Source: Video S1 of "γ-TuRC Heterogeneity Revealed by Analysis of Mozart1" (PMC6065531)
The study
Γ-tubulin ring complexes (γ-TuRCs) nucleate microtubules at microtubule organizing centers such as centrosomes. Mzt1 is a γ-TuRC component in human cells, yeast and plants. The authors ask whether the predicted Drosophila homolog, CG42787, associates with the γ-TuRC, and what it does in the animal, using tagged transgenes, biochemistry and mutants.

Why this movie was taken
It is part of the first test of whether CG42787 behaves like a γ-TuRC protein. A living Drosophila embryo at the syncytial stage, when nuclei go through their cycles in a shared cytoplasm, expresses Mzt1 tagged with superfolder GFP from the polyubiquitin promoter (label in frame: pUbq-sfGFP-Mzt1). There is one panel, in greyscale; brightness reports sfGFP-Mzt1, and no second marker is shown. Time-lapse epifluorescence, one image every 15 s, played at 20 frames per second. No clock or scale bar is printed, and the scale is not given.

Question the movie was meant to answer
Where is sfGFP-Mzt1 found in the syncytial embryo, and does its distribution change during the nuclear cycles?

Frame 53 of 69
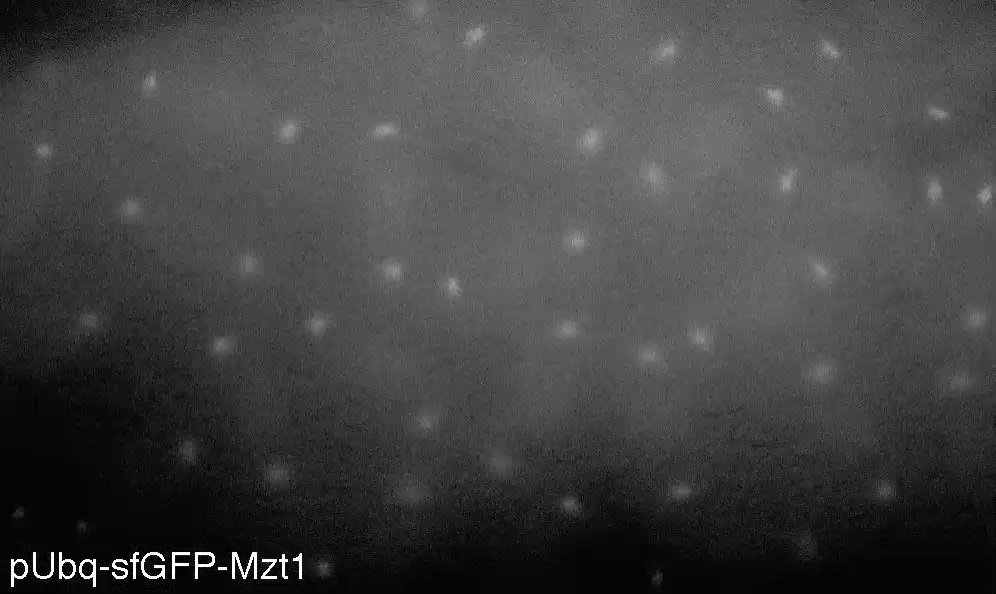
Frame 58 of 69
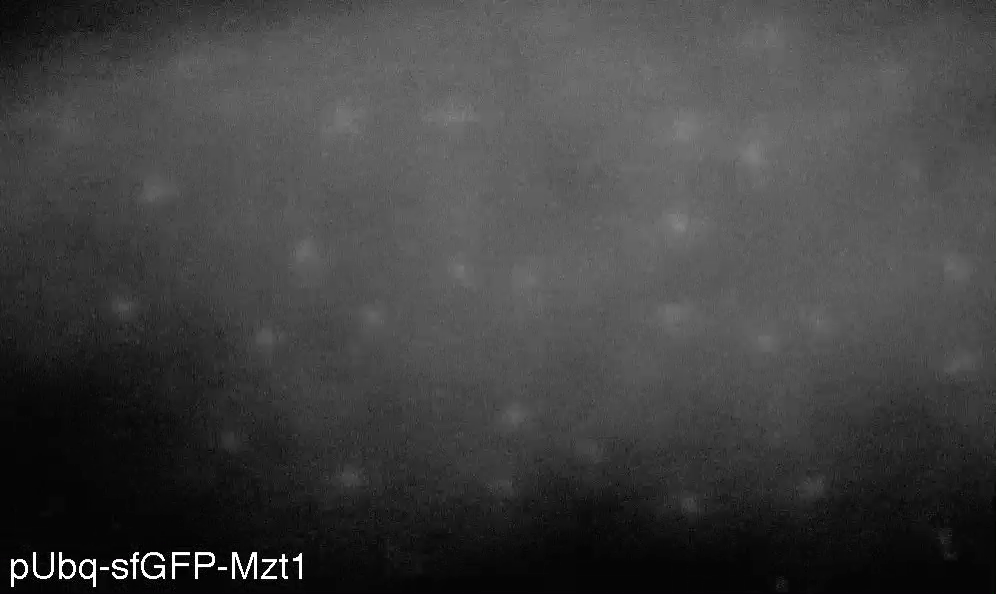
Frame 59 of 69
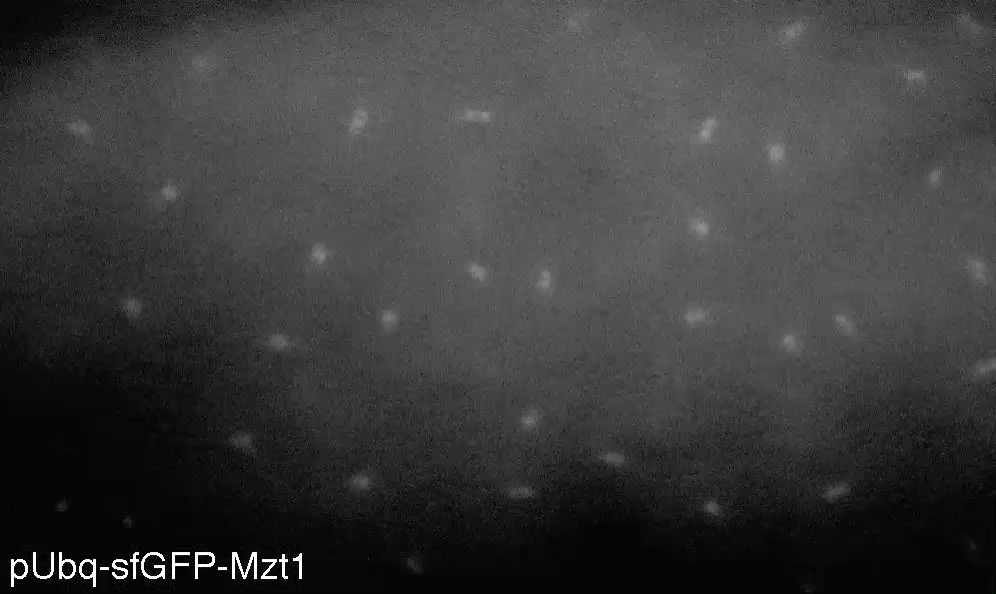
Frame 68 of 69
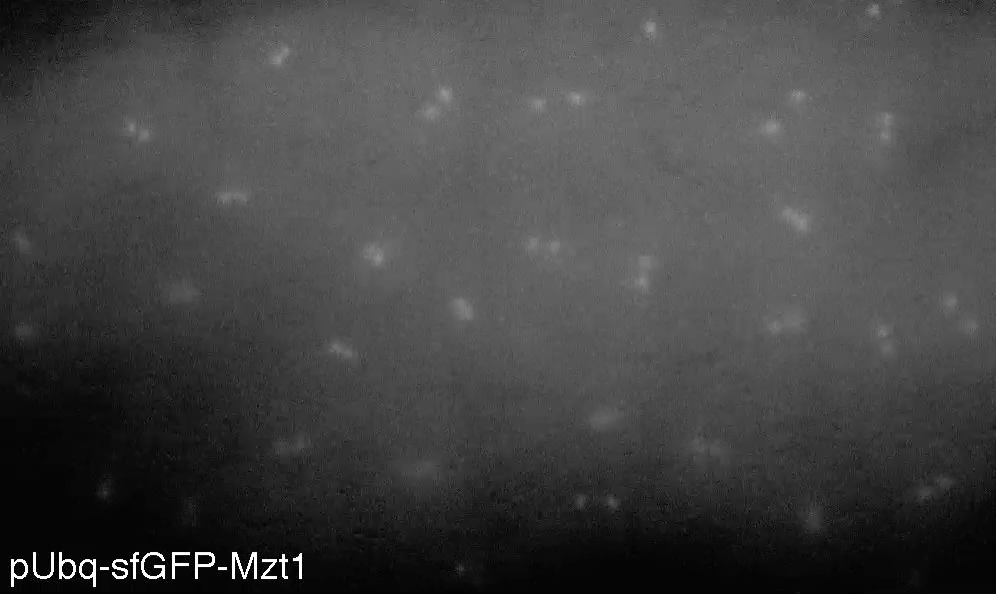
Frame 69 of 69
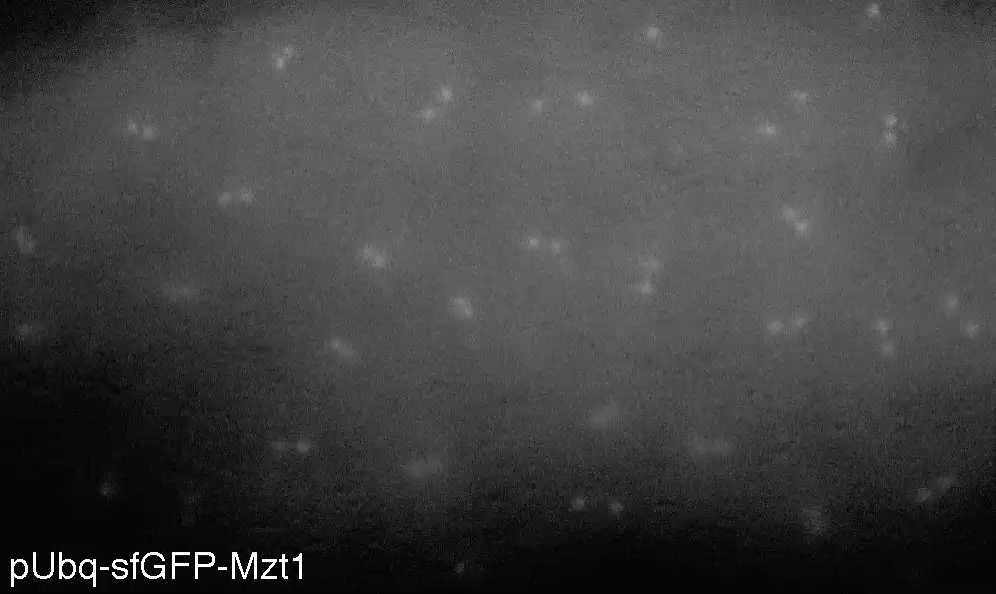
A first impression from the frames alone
Sister centrosomes seem to carry unequal sfGFP-Mzt1 as they part. Frames show that in several newly resolved pairs one focus looks brighter than its sister. In the upper-right pair the same member stays brighter through frames 65-69. Established knowledge: older and younger centrioles can differ in pericentriolar material, so unequal γ-TuRC inheritance is possible. Inference: sfGFP-Mzt1 may be shared unevenly at mitotic exit and equalise later, since the pairs early in the movie do not look so consistently unequal. The main rival is tilt, with the dimmer sister lying deeper and slightly out of focus.

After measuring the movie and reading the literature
Slight, unproven brightness difference between sister centrosomes
Just after sister centrosomes split in a fly embryo, about half of the pairs look slightly unequal in the tagged protein Mzt1, but pair by pair this is not clearly more than in the movie's earlier pairs, and the recording cannot show whether centrosome age is the cause.

At the end of mitosis in the syncytial fly embryo, each spindle pole splits into a centrosome with the old mother centriole and one with its former daughter. The first reader saw, in frames 63-69, one sister brighter in sfGFP-Mzt1 and suggested unequal inheritance that later evens out.

The evidence against a clear effect comes first. With each pair counted once, late pairs are not significantly more unequal than the movie's early pairs (8 of 16 versus 3 of 14 above 0.22 log2; p = 0.12). Late neighbours that are not sisters differ as much as sisters. Artificially dimming and compressing the early frames makes equal-looking pairs more unequal (23 of 84 pair-frames above 0.22).

What is seen is modest: about 1.18-fold per pair in the last three frames, only 1, 0 and 1 pairs beyond 1.41-fold, with the same brighter member throughout frames 67-69 in 9 of 12 pairs. The method recovers known 1.43- and 2-fold pairs. The named upper-right pair is truly uneven, 1.46-fold falling to 1.2-fold; the central pair is milder, and the lower-left pair I measured is inconsistent. Across pairs the difference falls in 10 of 16, with three clear rises, so evening out is not general. The long-term equalisation proposed by the reader is untested.

Cause is also untested. The movie is a single epifluorescence plane without centriole or depth marker. During the focus slip at frames 20-21, pairs beyond 1.41-fold rose from 0 to 3 of 14, and two flipped back afterwards, so focus can create such differences. Late spots that are dim are also wide (rho -0.63), yet within late pairs the dimmer sister is wider in only 9 of 16, so focus is not proven there either.

If part is real, it is expected. Old-mother centrosomes begin S phase with more Polo, evening out by its end, and with more Cnn; Asl is low on new mothers. Cnn and Spd-2 bring in gamma-tubulin complexes, so Mzt1 following them is an ordinary inference; only the protein would be new.

The source paper reports only localisation and bleaching; Figures 1 and 2 and the supplement text show no embryo centrosomes. The other two movies cannot test it.

Verdict: a slight inequality in about half of 16 pairs of one embryo; an age-linked cause is possible but unproven. Confocal stacks with Asl marking the older centriole would settle it.

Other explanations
1) Age-linked old-mother/new-mother difference (about 25% that it is the main cause; about 40% that it contributes). For: published asymmetry of Polo and Cnn at this stage; 9 of 12 pairs keep sign; the upper-right pair evens out. Against: evening out is not general. From first usable to last aperture value the difference falls in 10 of 16 pairs; changes above 0.1 are 8 falls and 3 rises, and selecting early, poorly resolved, noisy values favours apparent falls. The top-centre pair diverges (-0.15, -0.30, -0.45 in 67-69) as do C1 and B2. Nothing identifies the older centriole.
2) True inequality unrelated to age, e.g. PCM fragments during disassembly (about 10%): not excluded, no specific support.
First reader's 'equalises later': untested. Frames 1-12 are an earlier cycle, twice as bright and already well separated; no pair is followed from splitting to full separation with usable signal.

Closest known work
Nearest: PMC9156973 (opened). Same: syncytial embryos, newly separated pairs, new-mother centrosomes start S phase with less Polo, old mothers retain PCM, difference essentially gone by end of S phase; brighter member is annotated old mother. Differs: Polo, not a gamma-TuRC protein.
PMC8325959 (opened): GFP-Cnn initially larger on the old mother, repeated next cycle. Same pattern, other protein.
PMC4046630 and PMC4918730 (opened): Asl very low on new mothers at separation.
PMC10898259 (opened): gamma-tubulin and Grip71/75/128 curves averaged; no sister split in passages read. PMC10497398 (opened): Cnn and Spd-2 recruit gamma-tubulin complexes.
Left as new, if real: only the protein (ectopic sfGFP-Mzt1). I found no sister-by-sister report for it, in a search limited to open papers.

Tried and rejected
Free-width fits below about 15 px separation were unstable. Pairs M1, M2, L3 never reached usable separation; fits of B3, R1, C2, RM, B1 at frames 64-66 sometimes collapsed onto one spot (apparent log2 above 2) and were ignored. Pair e13 was mistracked in the focus test and is excluded from its counts. One aperture script failed and was rerun. Matched-separation comparison (20-27 px: late 0.30 in 21 pair-frames, early 0.09 in 6) repeats pairs and is not independent, so the pair-level test replaces it. The binomial p = 0.0004 for sign persistence is not evidence for age: early pairs and a tilted pair persist too.

